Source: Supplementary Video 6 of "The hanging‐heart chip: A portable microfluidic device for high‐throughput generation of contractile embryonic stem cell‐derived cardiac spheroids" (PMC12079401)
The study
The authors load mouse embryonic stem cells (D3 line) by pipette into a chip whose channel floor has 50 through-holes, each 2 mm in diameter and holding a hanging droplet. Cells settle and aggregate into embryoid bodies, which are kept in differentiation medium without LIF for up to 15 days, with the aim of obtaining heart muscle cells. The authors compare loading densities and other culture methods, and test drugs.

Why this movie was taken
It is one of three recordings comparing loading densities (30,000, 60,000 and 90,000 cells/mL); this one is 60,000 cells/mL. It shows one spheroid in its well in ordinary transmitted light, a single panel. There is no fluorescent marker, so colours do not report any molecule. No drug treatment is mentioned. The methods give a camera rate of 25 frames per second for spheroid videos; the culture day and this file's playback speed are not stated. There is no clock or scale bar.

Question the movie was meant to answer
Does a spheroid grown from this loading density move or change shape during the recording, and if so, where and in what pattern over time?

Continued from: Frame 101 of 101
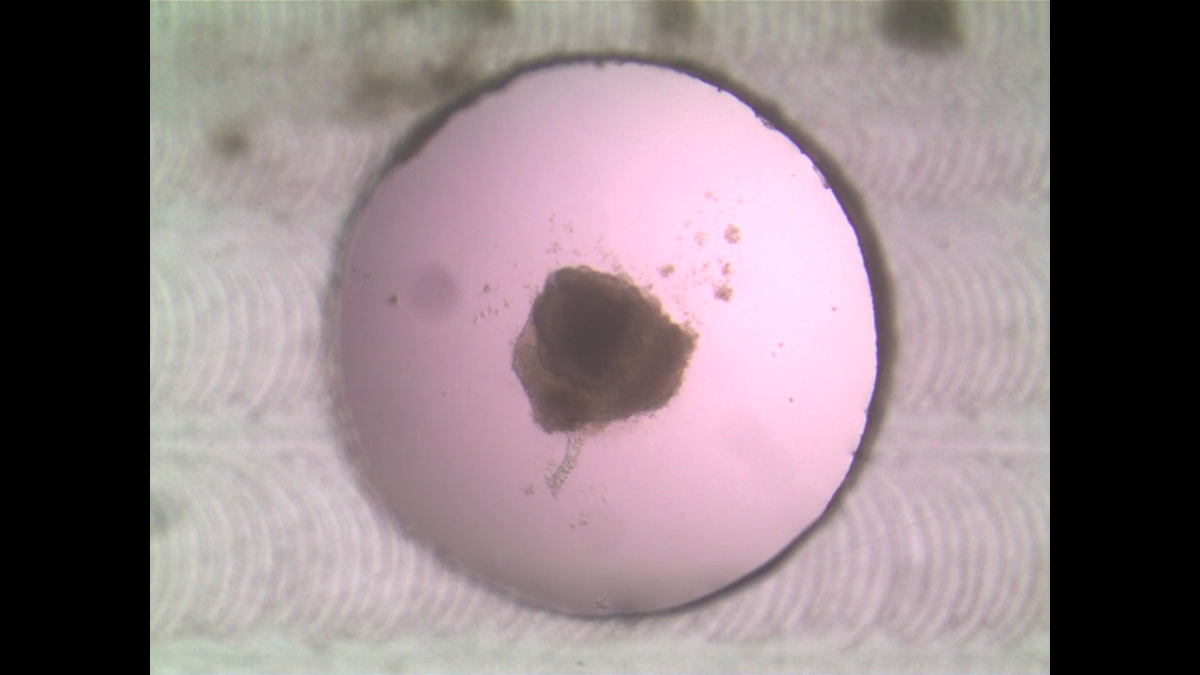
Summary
Mouse embryonic stem cells in a hanging droplet adhere to one another and, without LIF, differentiate as an embryoid body about 0.65 mm across. This body contains a contractile region. The scalloped margin of its dark lobe, beside the translucent flank, is drawn inward and released about twenty times in 101 frames, by about 2.5 µm on average and up to about 4 µm. The interior of the lobe moves about half as far, the angular corner about a quarter as far, and the strand and hole rim do not move in step. The body's outline encloses about 0.3% less area when the margin is in, so the tissue is compressed and not merely swaying. Cardiomyocytes shortening on each calcium release are the likely cause, although nothing here labels calcium or sarcomeres.

A second, slow movement runs alongside: the body, its strand and most of the loose clumps turn together by about 1°, carrying the strand's tip about 13 µm with no recoil. Slow droplet flow or settling probably drives it.

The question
Largely answered. This spheroid does move and change shape, chiefly at one margin of the dark lobe (compare frames 18 with 19, 61 with 62, and 90 with 91). The movement repeats throughout. In places it returns about every three frames (frames 28 to 40); elsewhere it holds inward (49 to 55) or rests outward (59 to 61, 95 to 99), and no single period stands out. The beat rate stays open. At 25 frames per second the spacing would mean about five contractions per second, well above the 50 to 70 per minute of other mouse embryoid bodies at room temperature [PMC5744947], so the file has probably been sped up or thinned. In the companion recordings, the 30,000 cells/mL body twitches more regularly, while the 90,000 body shows one brief shift of the whole body and no clear repeated twitch. One body each cannot rank the densities.

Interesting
1. One side of the body does most of the moving. Either muscle is confined to that lobe, or it is more widespread and only that margin is free to yield. I am confident of the local motion but not of the muscle's extent. Calcium imaging at a known frame rate, followed by troponin T staining of sections, would map it.

2. The contractions look irregular. The pacemaker may be unsteady, two foci may be poorly coupled, or a steady beat may be sampled too coarsely. The last is my first guess, because the margin often moves fully in one frame. An unthinned recording of the same body would decide; a gap-junction blocker would then test coupling.

3. Some loose clumps near the beating margin shift by up to about 1 µm the opposite way when it draws in, possibly medium displaced by the lobe. Confidence is low because the clumps are small and faint. Tracer beads around beating and arrested bodies would show whether beating stirs the droplet enough to aid nutrient exchange.

4. The translucent flank could be an early fluid-filled cyst bounded by endoderm, or a smaller aggregate that fused. Optical sections stained for laminin, GATA4 or SOX17 would distinguish these, and viability dyes would show whether the dark centre is dying or merely thick.

